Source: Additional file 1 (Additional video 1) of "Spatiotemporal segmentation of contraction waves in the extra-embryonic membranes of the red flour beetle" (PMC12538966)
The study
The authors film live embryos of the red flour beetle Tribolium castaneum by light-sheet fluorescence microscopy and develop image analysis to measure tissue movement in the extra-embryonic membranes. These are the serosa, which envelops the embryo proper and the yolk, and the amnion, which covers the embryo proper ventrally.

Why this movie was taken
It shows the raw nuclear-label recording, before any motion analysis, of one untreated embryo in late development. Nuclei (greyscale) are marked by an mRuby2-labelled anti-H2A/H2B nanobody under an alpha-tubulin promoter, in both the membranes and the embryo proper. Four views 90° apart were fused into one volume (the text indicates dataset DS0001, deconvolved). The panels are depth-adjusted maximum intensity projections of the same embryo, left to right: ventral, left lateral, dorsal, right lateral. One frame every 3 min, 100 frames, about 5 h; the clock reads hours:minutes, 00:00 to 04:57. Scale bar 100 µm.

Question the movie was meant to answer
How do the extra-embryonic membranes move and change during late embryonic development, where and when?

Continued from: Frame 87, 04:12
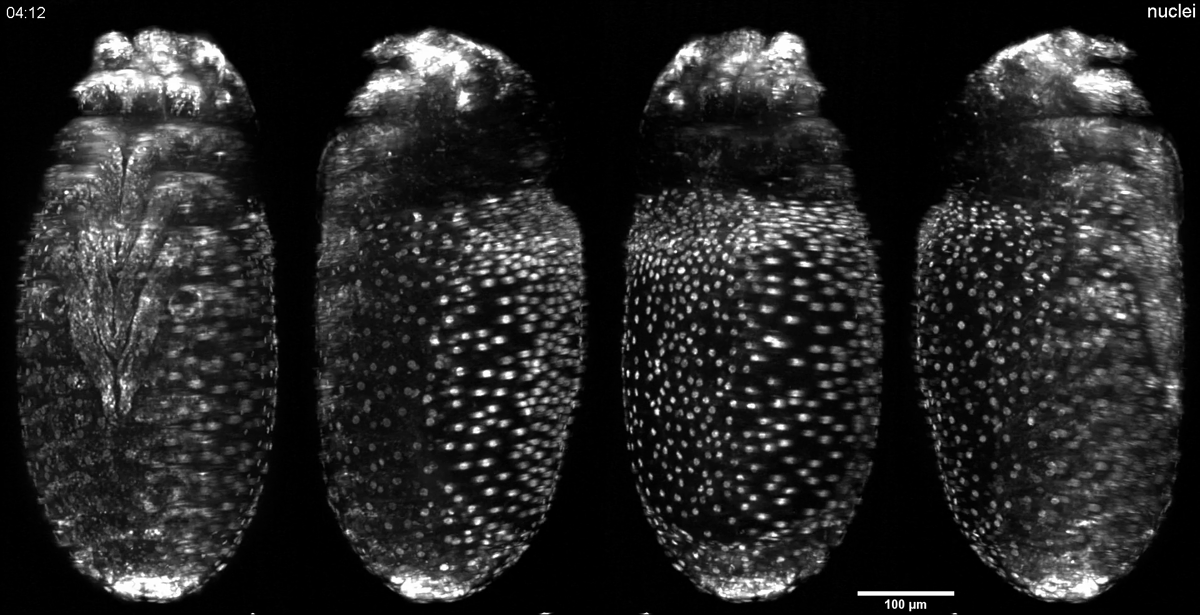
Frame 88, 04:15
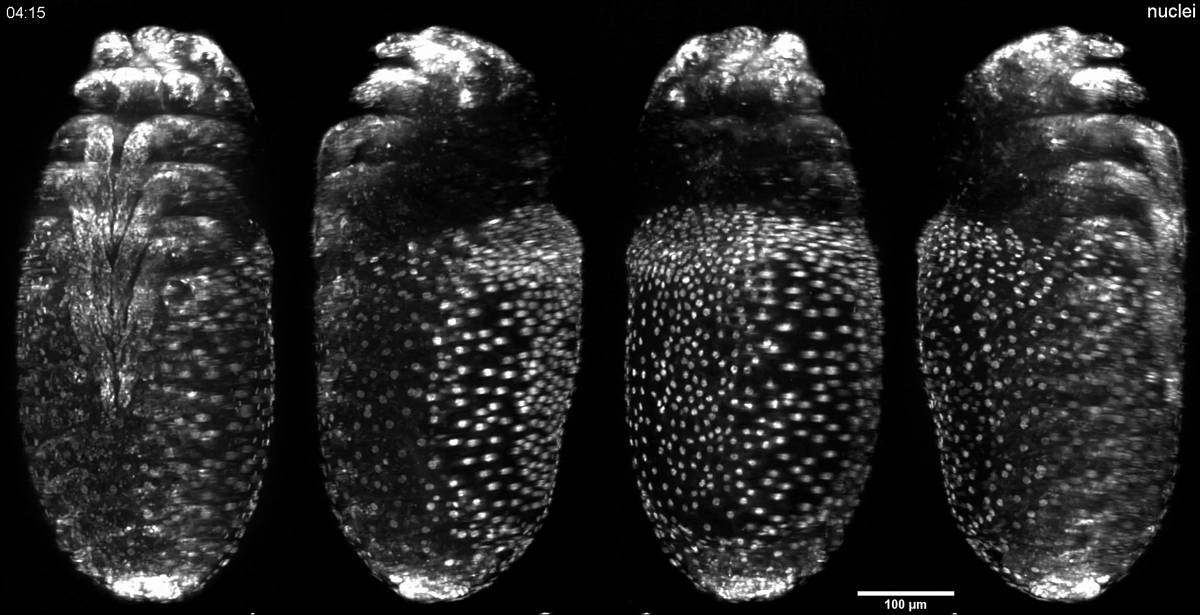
The serosal edge slides farther back over the thorax, but more slowly than in the recoil just before, so the elastic jump is giving way to steadier contraction. The dorsal rim retreats about 13 µm and its band of nuclei stays packed. On the left flank, seen from the ventral side, the front withdraws roughly 25–40 µm. Behind the rim the whole sheet converges: dorsal cells of the anterior trunk follow by about 10 µm, while those toward the rear move headward by about 5 µm, with a nearly still zone about two thirds of the way along. The flank cells shift slightly toward the back.

As the cover leaves, the thorax keeps relaxing forward. The front of the leg array extends roughly 10–20 µm headward and its foremost segments part and round up, while the rear tips move only about 6 µm. A ring-like structure on the flank behind the legs, perhaps a pleuropod, also moves headward by about 10 µm as the serosal front near it goes backward, so the membrane is sliding over the embryo rather than carrying it.

The leg and segment borders now look crisp, probably because covering membrane is gone, though less motion blur would also sharpen them. The back remains unclosed ahead of the rim.

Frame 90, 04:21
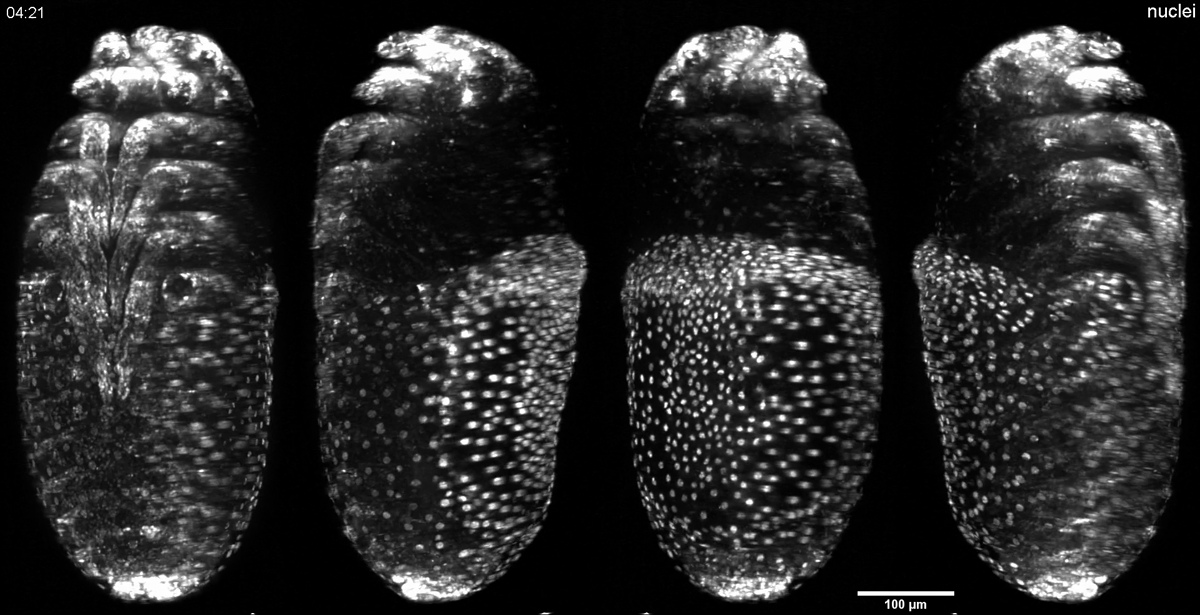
The serosa now withdraws at a steady pace, which points to ongoing contraction rather than a fading elastic recoil. The dorsal rim retreats about 15 µm in each 3-minute step, much like the step before.

The whole sheet takes part. Recognizable mid-trunk serosal cells shift about 15 µm posteriorly, roughly half as far as the rim, while dorsal cells nearer the rear move headward by about 6–10 µm and flank cells move toward the back. The sheet is drawn toward a zone on the rear half of the back, so nuclei crowd there as well as behind the edge. The left flank edge retreats faster than the dorsal rim, tilting the front as the sheet gathers dorsally. The rim bulges as a shoulder, probably where it constricts the yolk.

Faint, sparse nuclei remain ahead of it, probably amnion drawn along behind the serosa, so the back is still unclosed. A second ring-like structure on the opposite flank stands out beside the retreating cover, which supports paired pleuropods on the first abdominal segment. The head barely moves, and the legs ease slightly headward.

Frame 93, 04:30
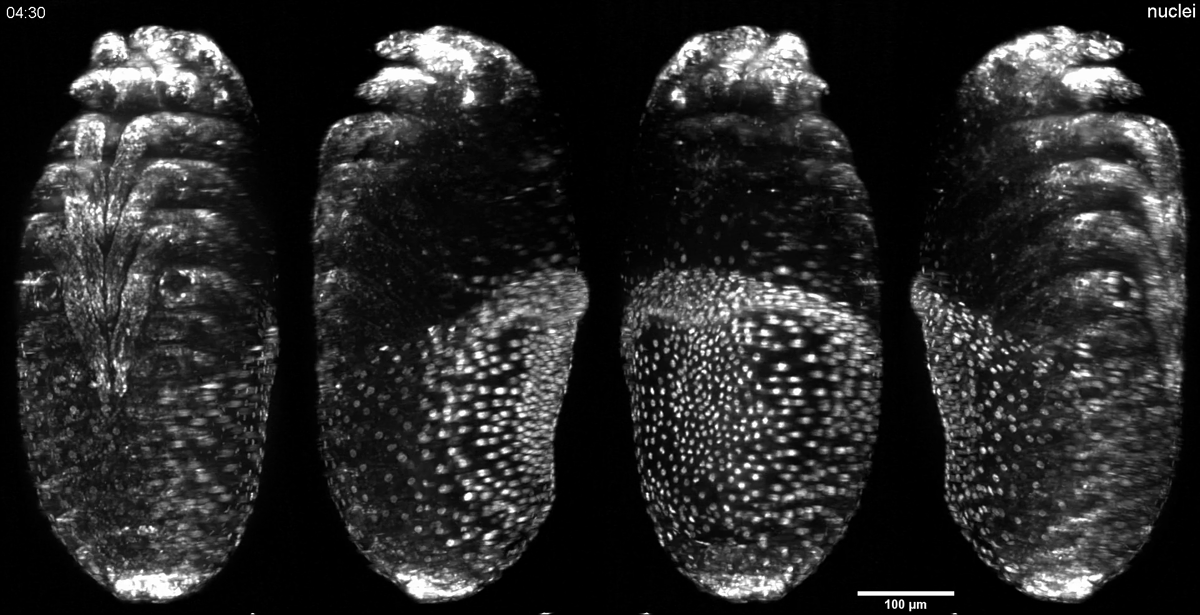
The serosa keeps contracting at a nearly steady pace and now withdraws faster on the flanks than along the back, so the sheet is gathering dorsally as well as lengthwise. The dorsal rim retreats about 35–40 µm in 9 minutes, while both flank fronts withdraw roughly 50–60 µm and uncover the pleuropods. The edge therefore slopes more steeply from the back down to each side.

Trunk serosal cells behind the rim move posteriorly by about 20–30 µm, and those toward the rear move headward by about 10–20 µm, so the dorsal sheet shortens from both ends and its nuclei crowd together about two thirds of the way along the back. The rear is still covered, so this headward movement is stretching or drawing in the posterior sheet before any edge is seen there. The back profile hollows behind the rim and a corner forms near the rear, probably because the contracting sheet is indenting the yolk.

More sparse nuclei appear just ahead of the rim, probably amnion drawn along behind the serosa, although stretched edge cells of the serosa are possible. The head and legs hardly move, so the embryo's rebound is essentially over, while its back remains unclosed.

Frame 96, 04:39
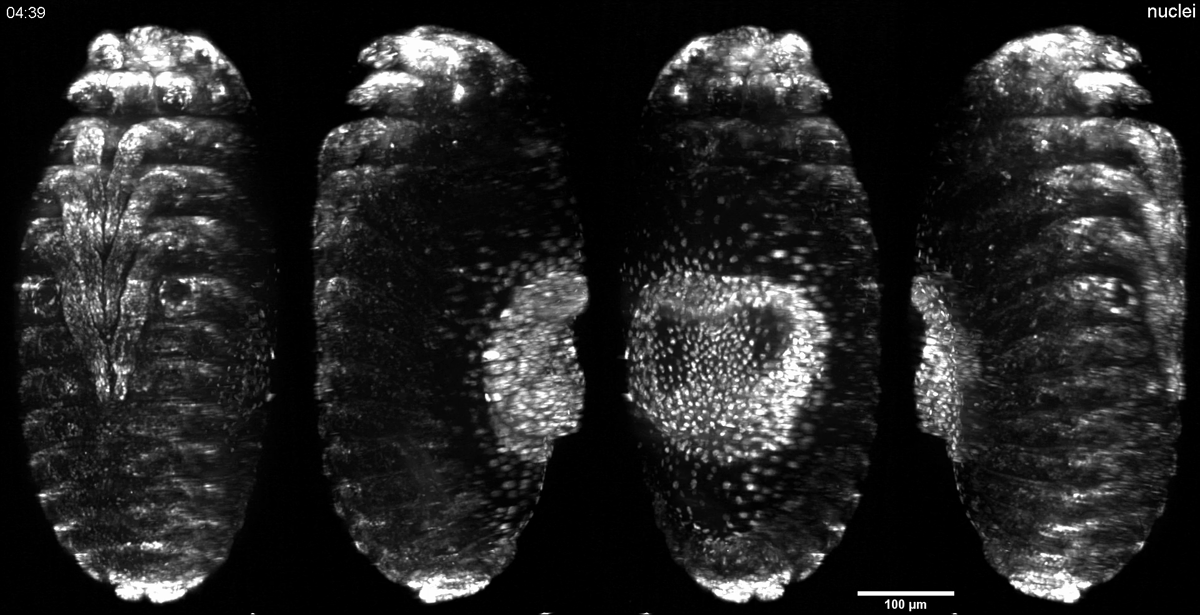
The serosa slips off the posterior end of the embryo and contracts into a compact dorsal disc, the likely forerunner of the dorsal organ. At 04:33 its nuclei still cover the rear abdomen, and the dorsal front rim has moved only about 10 µm. By 04:36 the posterior ventral cover has gone, exposing the abdominal segments, and the sheet's edge has swung onto the back. By 04:39 its rear edge lies well over 100 µm ahead of the posterior pole. As the rear lets go, the front rim reverses and moves headward by roughly 10–15 µm, which suggests that the rear attachment had been holding it under backward tension. The sheet now closes in from the sides and rear.

This burst probably occurs because the edge passes the egg's widest part, so contraction no longer has to stretch it around the embryo. In other Tribolium embryos the edge likewise squeezes and then quickly clears the abdomen (PMC4786423). Nuclei pack most densely at the disc's margin, and the back profile steps in behind it, suggesting a rim pinching the yolk. Sparse nuclei now lie beyond the rim at both front and rear, supporting amnion drawn in behind the serosa. The back remains unclosed.

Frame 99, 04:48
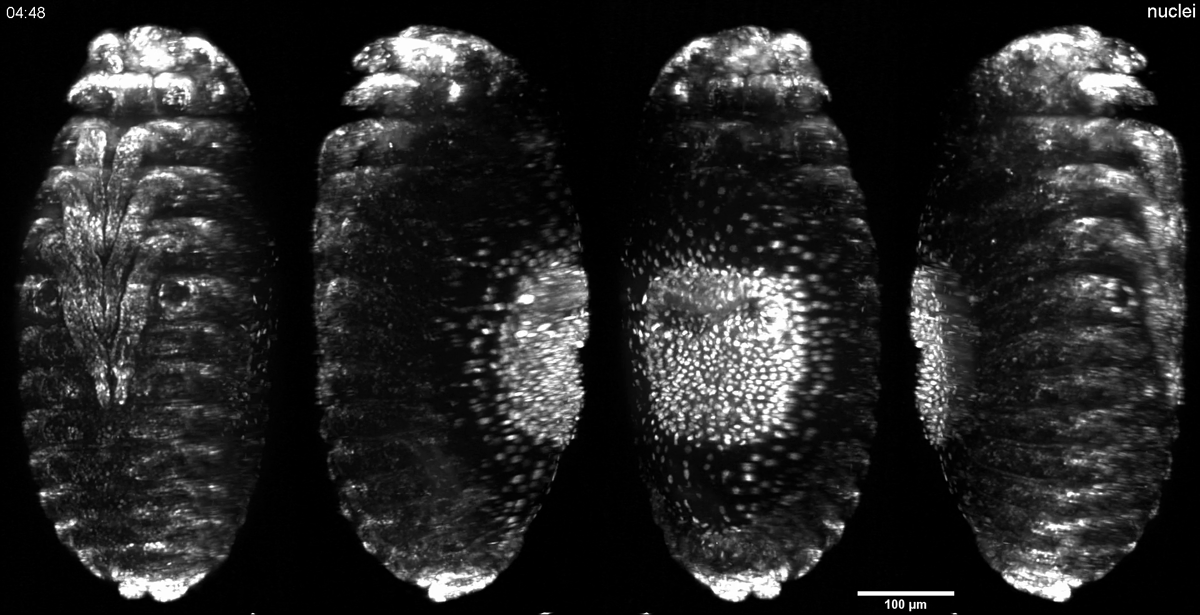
The serosa compacts from a rimmed, hollow disc into a more uniform plaque, as its rear and side margins draw in and its middle crowds up. Over 9 minutes the disc narrows by roughly 20 µm and shortens by only about 10 µm, so the burst of withdrawal has slowed. Its front edge creeps headward by about 10 µm while the rear edge advances by somewhat more, so the plaque as a whole shifts slightly toward the head. The sparse centre fills from the rear forward, leaving a thin transverse furrow near the front. Serosal cells are probably contracting and growing taller as they lose surface area, although a sheet unfolding out of the hollow would also bring more nuclei into view.

The step behind the disc smooths out and the hollow in the back becomes shallower, probably as yolk pushes back once the margin relaxes. The pinching rim I described was therefore transient, and the disc is not yet visibly sinking. Sparse, probably amniotic, nuclei surround it, while the flanks and legs barely move and the back remains unclosed.

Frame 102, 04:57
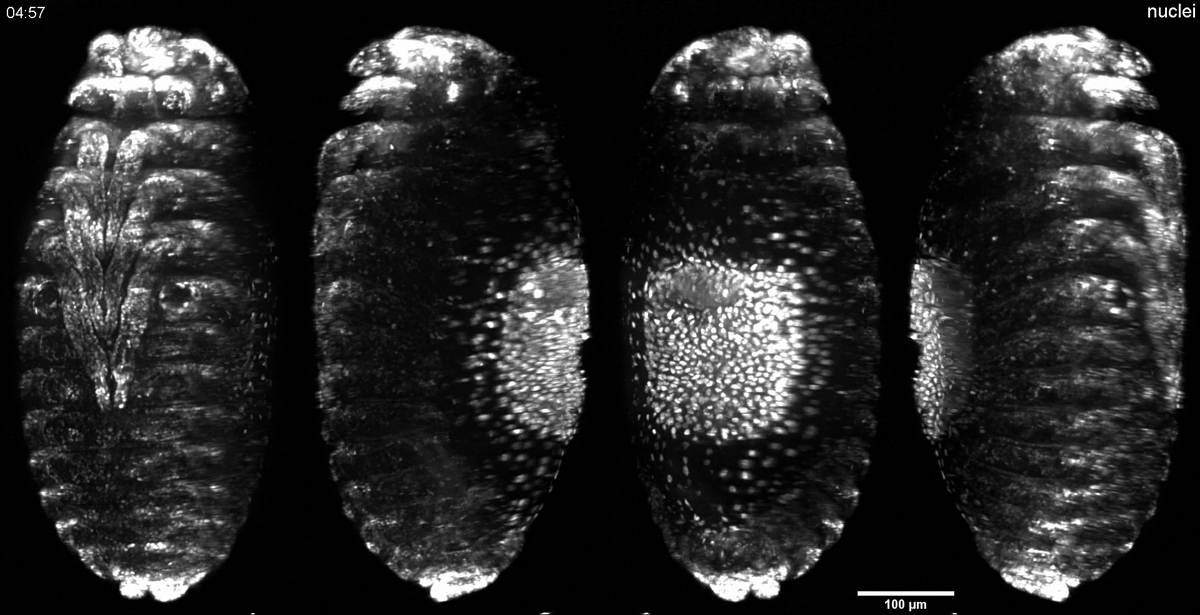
The serosa now rearranges within a nearly fixed outline, so the fast withdrawal has given way to slow compaction. Its front, rear and side margins shift by only a few micrometres in 9 minutes, but inside, nuclei behind the transverse furrow move headward by roughly 10–15 µm and close most of the gap. The tight whorl of nuclei at the furrow's right end loosens into evenly spaced cells by 04:54, so local folding there is probably being smoothed out. This favours the sheet unfolding and redistributing its cells over further loss of area, though cells could also be growing taller, which nuclei cannot show.

One oval, hazy pocket with a crowded rim remains at the left front, where serosal cells probably lie deeper. It could be a leftover fold or the start of sinking, but it is not clearly deepening. The surrounding, probably amniotic, nuclei and the flanks barely move. The recording therefore ends with a compact dorsal plaque, before visible internalization or closure of the back.

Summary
The serosa, a thin epithelium around embryo and yolk, pulsed repeatedly while closed, then opened near the head and contracted onto the back. From 00:00 to 01:12 it was nearly static, apart from a slow posterior creep of the crowded dorsal sheet behind the head. Five out-and-back pulses followed, starting at about 01:15, 02:03, 02:36, 03:09 and 03:36. In most, flank cells moved posteriorly and ventrally by roughly 5–10 µm and then returned, often overshooting dorsally; the right flank led. At 03:24 to 03:27, during the return of the fourth, the membrane at the head end dropped back about 17 µm, and it tightened further to 04:03. A sixth pull began at 04:00, and a clear opening appeared at 04:06 to 04:09. The head squeezed out, the anterior serosa recoiled by roughly 100 µm, and by 04:12 the embryo had sprung forward. The dorsal rim then withdrew about 12–15 µm per 3 min, while the rear of the sheet moved headward and the flanks moved dorsally. Between 04:33 and 04:39 the sheet slipped off the posterior abdomen. It compacted into a dorsal plaque, roughly 160 by 170 µm at 04:57. Sparse nuclei around it are probably amnion. Neither internalization nor dorsal closure was seen.

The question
The movie answers the question well for the serosa. Before opening, movement comes in brief pulses over the flanks and dorsal trunk, with onsets 48, 33, 33, 27 and 24 minutes apart, so the rhythm quickens toward rupture. Afterward come anterior recoil at 04:06 to 04:12, convergence from both ends and both flanks to 04:33, posterior release by 04:39, and slow compaction to 04:57. The still zone lies about two thirds of the way along the back, so the sheet contracts throughout rather than only sliding backward. The exact rupture time and site are unresolved at 3-min intervals; a small earlier opening, at 03:27 or 03:48, cannot be excluded. The amnion has no distinct marker, so its rupture, which comes first in other work (PMC4786423), and its movement are only inferred. Forces are not measured, and the final dorsal organ stage lies beyond the recording.

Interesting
First, the pulses grow more frequent and generally stronger before the opening. I am confident of the movement and its timing, less of its cause. Ventral membrane contraction followed by dorsal serosal contraction would explain the two phases, but embryonic muscle or yolk flow could drive them. The overshoot may ratchet the sheet dorsally. Imaging myosin in each membrane and blocking muscle activity would separate these.

Second, the head and legs are drawn rearward before opening (compare 03:21 with 04:03) and shift back headward by 04:21. The closed membrane probably compresses the embryo elastically, though embryonic muscle or yolk flow could contribute. I am moderately confident. Cutting the serosa early should trigger the rebound, and reducing serosal myosin activity should weaken the compression.

Third, the front rim moves headward by 10–15 µm as the rear slips off the abdomen, and the disc then fills from the rear forward, while a hazy pocket remains at its left front at 04:57. The sheet was probably under lengthwise tension until its rear let go. The pocket could mark where sinking starts, but my confidence in that is low. Membrane labelling, cell-height measurements and longer recordings of several embryos would tell.

